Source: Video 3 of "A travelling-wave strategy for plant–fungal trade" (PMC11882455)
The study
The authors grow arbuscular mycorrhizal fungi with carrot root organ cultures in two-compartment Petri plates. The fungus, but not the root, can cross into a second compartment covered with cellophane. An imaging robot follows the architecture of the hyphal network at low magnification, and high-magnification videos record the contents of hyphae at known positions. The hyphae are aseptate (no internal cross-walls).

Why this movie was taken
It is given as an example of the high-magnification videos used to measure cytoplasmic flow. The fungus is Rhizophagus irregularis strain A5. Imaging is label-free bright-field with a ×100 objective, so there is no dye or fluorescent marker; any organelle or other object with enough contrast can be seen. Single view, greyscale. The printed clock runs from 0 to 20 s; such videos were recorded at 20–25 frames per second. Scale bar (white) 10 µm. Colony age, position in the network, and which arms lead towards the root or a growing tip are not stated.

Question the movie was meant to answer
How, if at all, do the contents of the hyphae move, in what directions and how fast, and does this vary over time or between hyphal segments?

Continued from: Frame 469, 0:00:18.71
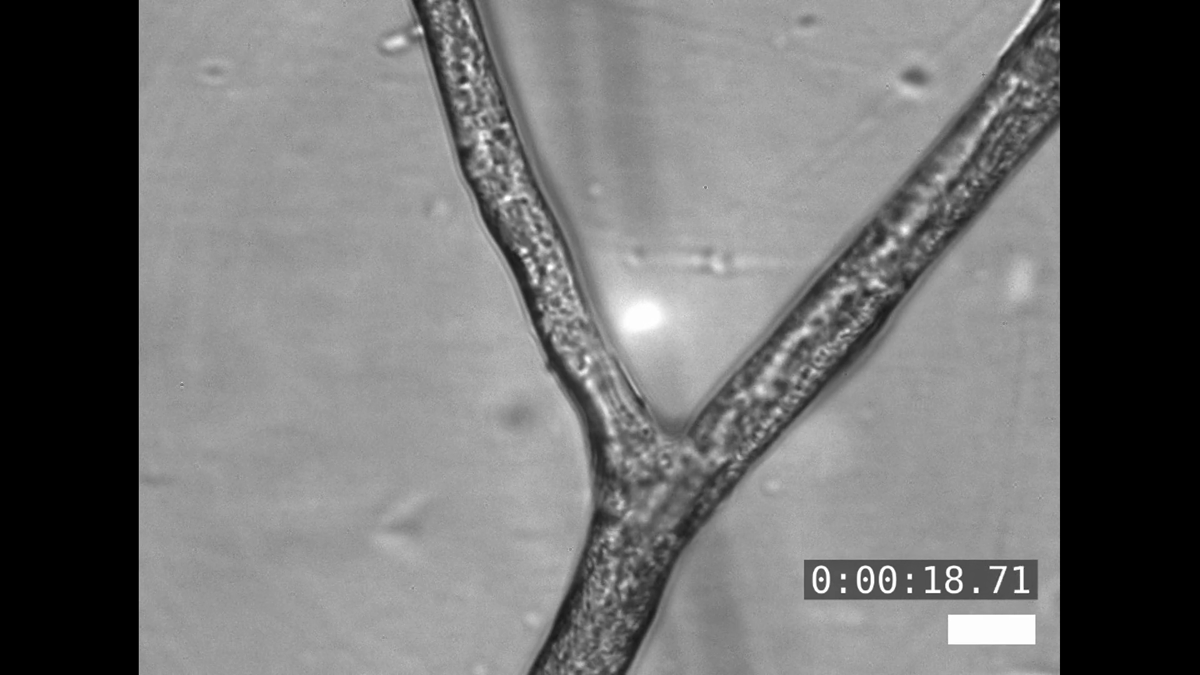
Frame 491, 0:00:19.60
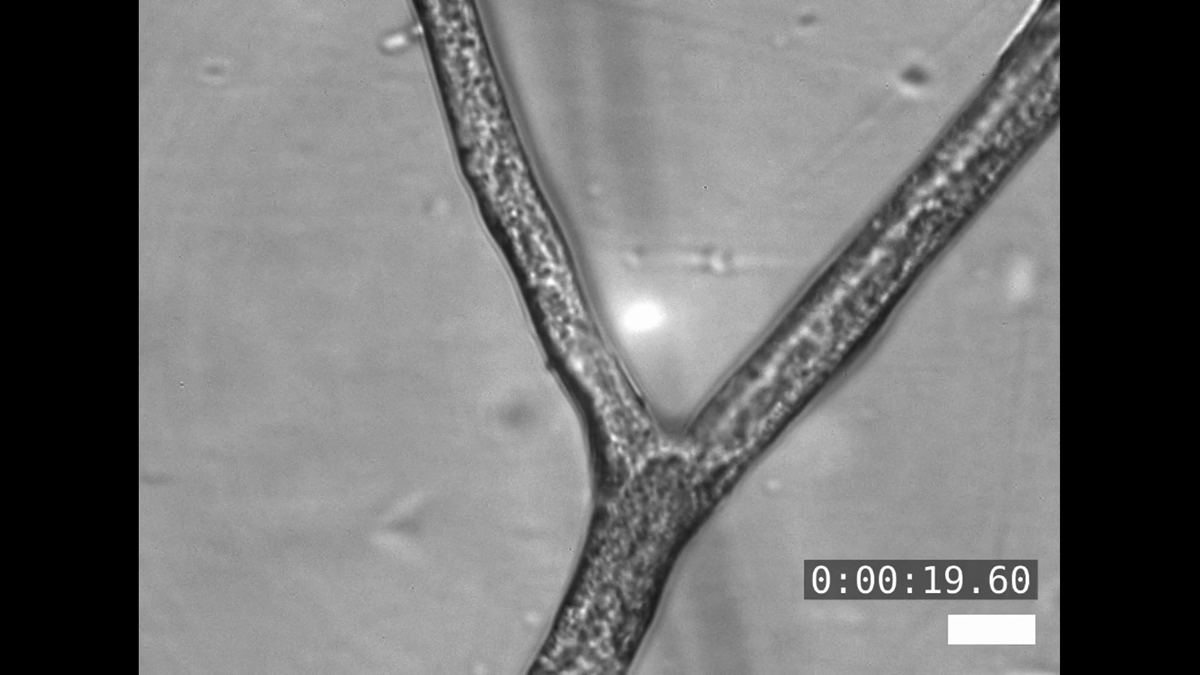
The fungus pushes the plug of finely granular cytoplasm from the lower arm up into the junction. Its rounded front rises about 6 µm between 19.0 and 19.6 s, near 10 µm/s, and nearly reaches the inner fork, while granules behind it follow at about 12 µm/s. The front domes in the middle, as bulk flow fastest in the tube's centre would make it, though a soft vacuolar membrane could also shape it. Coarser granules follow from farther down the arm.

The plug replaces the smooth oblique band and displaces the granules above it, which are leaving into the left arm at roughly 3–5 µm/s rather than arriving from it. The junction thus splits one supply: a slower share goes left and a faster share right, where lanes that had differed now all run at about 12 µm/s. A refractile line lies across the right arm's mouth without stopping this flow. No return stream is evident in any arm.

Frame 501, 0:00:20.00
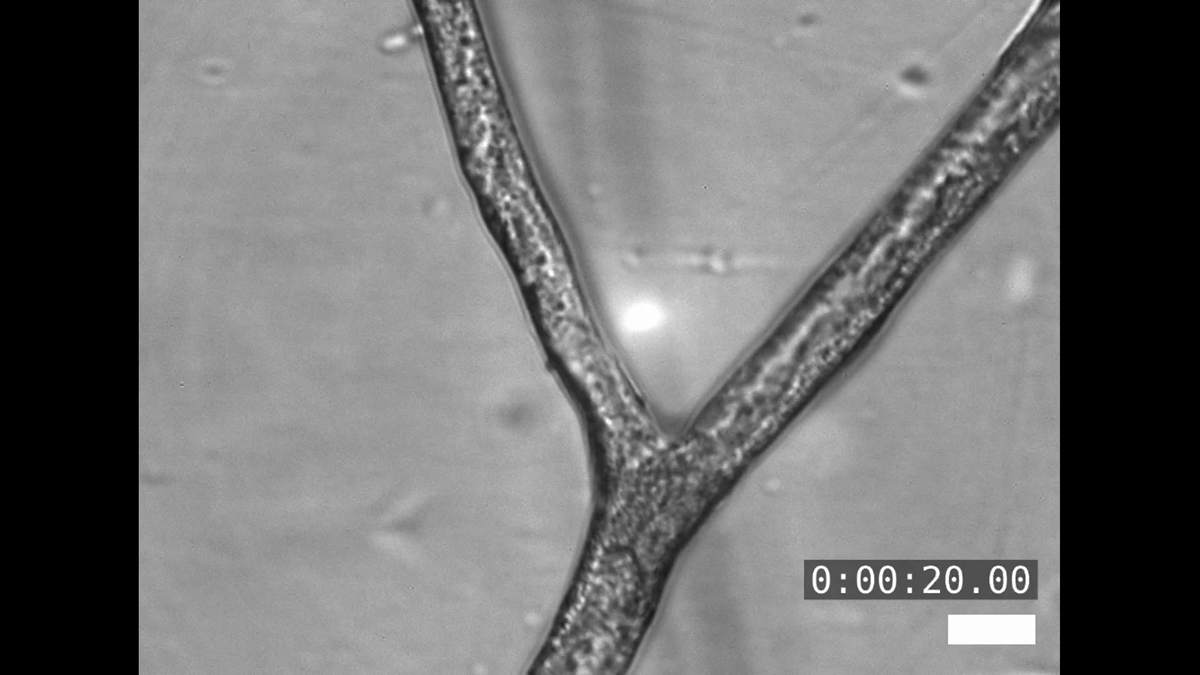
The fungus keeps driving cytoplasm from the lower arm through the junction, now with a second compartment following the first. A rounded, refractile-rimmed front rises about 4 µm in the lower arm in 0.4 s, near 10 µm/s, with coarse granules behind it. It shares the 11–13 µm/s of its surroundings, which favours bulk flow carrying finely granular and coarser domains in series; the rim may be a soft vacuolar membrane.

Ahead of it, the first plug reaches the inner fork and loses its sharp dome by about 19.87 s. The refractile line across the right arm's mouth gives way, and fine granules run continuously into that arm, whose main lanes carry them outward at 10–12 µm/s; its inner lane has slowed to roughly 7–8 µm/s. Granules on the left side of the junction continue out along the left arm at about 5 µm/s.

The movie ends with one-way distribution: the lower arm feeds both others, mostly the faster right arm, where two-way traffic ran in the left and lower arms at the start.

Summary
The hypha works as an open three-way junction that shifts from two-way to one-way traffic within 20 s, with no visible change in its walls. Early on, the left arm carries most granules away from the junction at about 5 µm/s while faster pulses, 5–16 µm/s, run the other way. The lower arm sends granules up both flanks at about 5 µm/s while left-arm material descends its centre. The right arm flows outward at 5–6 µm/s, except that the inner half of its mouth drifts back toward the fork until about 4 s. One left-arm packet enters the lower arm at 4.4 s, stalls as a dense band by 7.2 s and then breaks up. The lower arm's centre turns inward from about 8 s and flows only inward by 12.5–13.5 s. The left arm's pulses last enter the junction at about 13–14 s and are gone by 15.3 s. The lower arm then feeds both others, speeding up to about 12 µm/s; the right arm's inner lane peaks near 18–20 µm/s, while the left stays at 5.

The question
Contents move in all three arms from the start, in both directions at once within the left arm (0–14 s) and the lower arm (clearest at 0–7 s). The strand along the lower arm's outer side feeds the right arm throughout. Speeds vary with time and between segments: about 5–20 µm/s in the right arm, 5–12 µm/s toward the junction in the lower arm, and a steady 5 µm/s outward in the left arm. Lanes also differ, the right arm's inner lane running at over twice the speed of its outer lane at 15–16 s. Other work on arbuscular mycorrhizal hyphae also found simultaneous two-way transport and reversals within seconds (PMC6584331). Root and tip directions are not stated, so no stream can be assigned to carbon or phosphorus, and the driving force is not visible.

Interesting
1. The left arm's outward stream stays near 5 µm/s while opposing pulses come and go and the right arm's flow triples. Two drivers may coexist: a steady, perhaps motor-driven, stream and a variable bulk flow. I am confident of the steady speed, much less of motors; cytoskeletal inhibitors, with pressure changed separately, would test it.

2. The lower arm's centre and the inner half of the right arm's mouth both reverse within seconds. A shift in pressure balance among the arms could do this. I am fairly confident of the reversals, since a dense band can be followed as it slows, stops and breaks up before its surroundings turn; slow loss of focus could exaggerate the fading of the left arm's counterflow. Longer recordings at several depths and at neighbouring junctions would show whether such switches recur.

3. Left-arm and lower-arm contents meet with little visible mixing. Laminar flow is expected in so narrow a tube, so a particle's starting lane may help set its exit, while small solutes could still diffuse between lanes. I am fairly confident of the lanes, unsure of sorting. Photoactivating labelled organelles and a small soluble dye in one lane would test it.

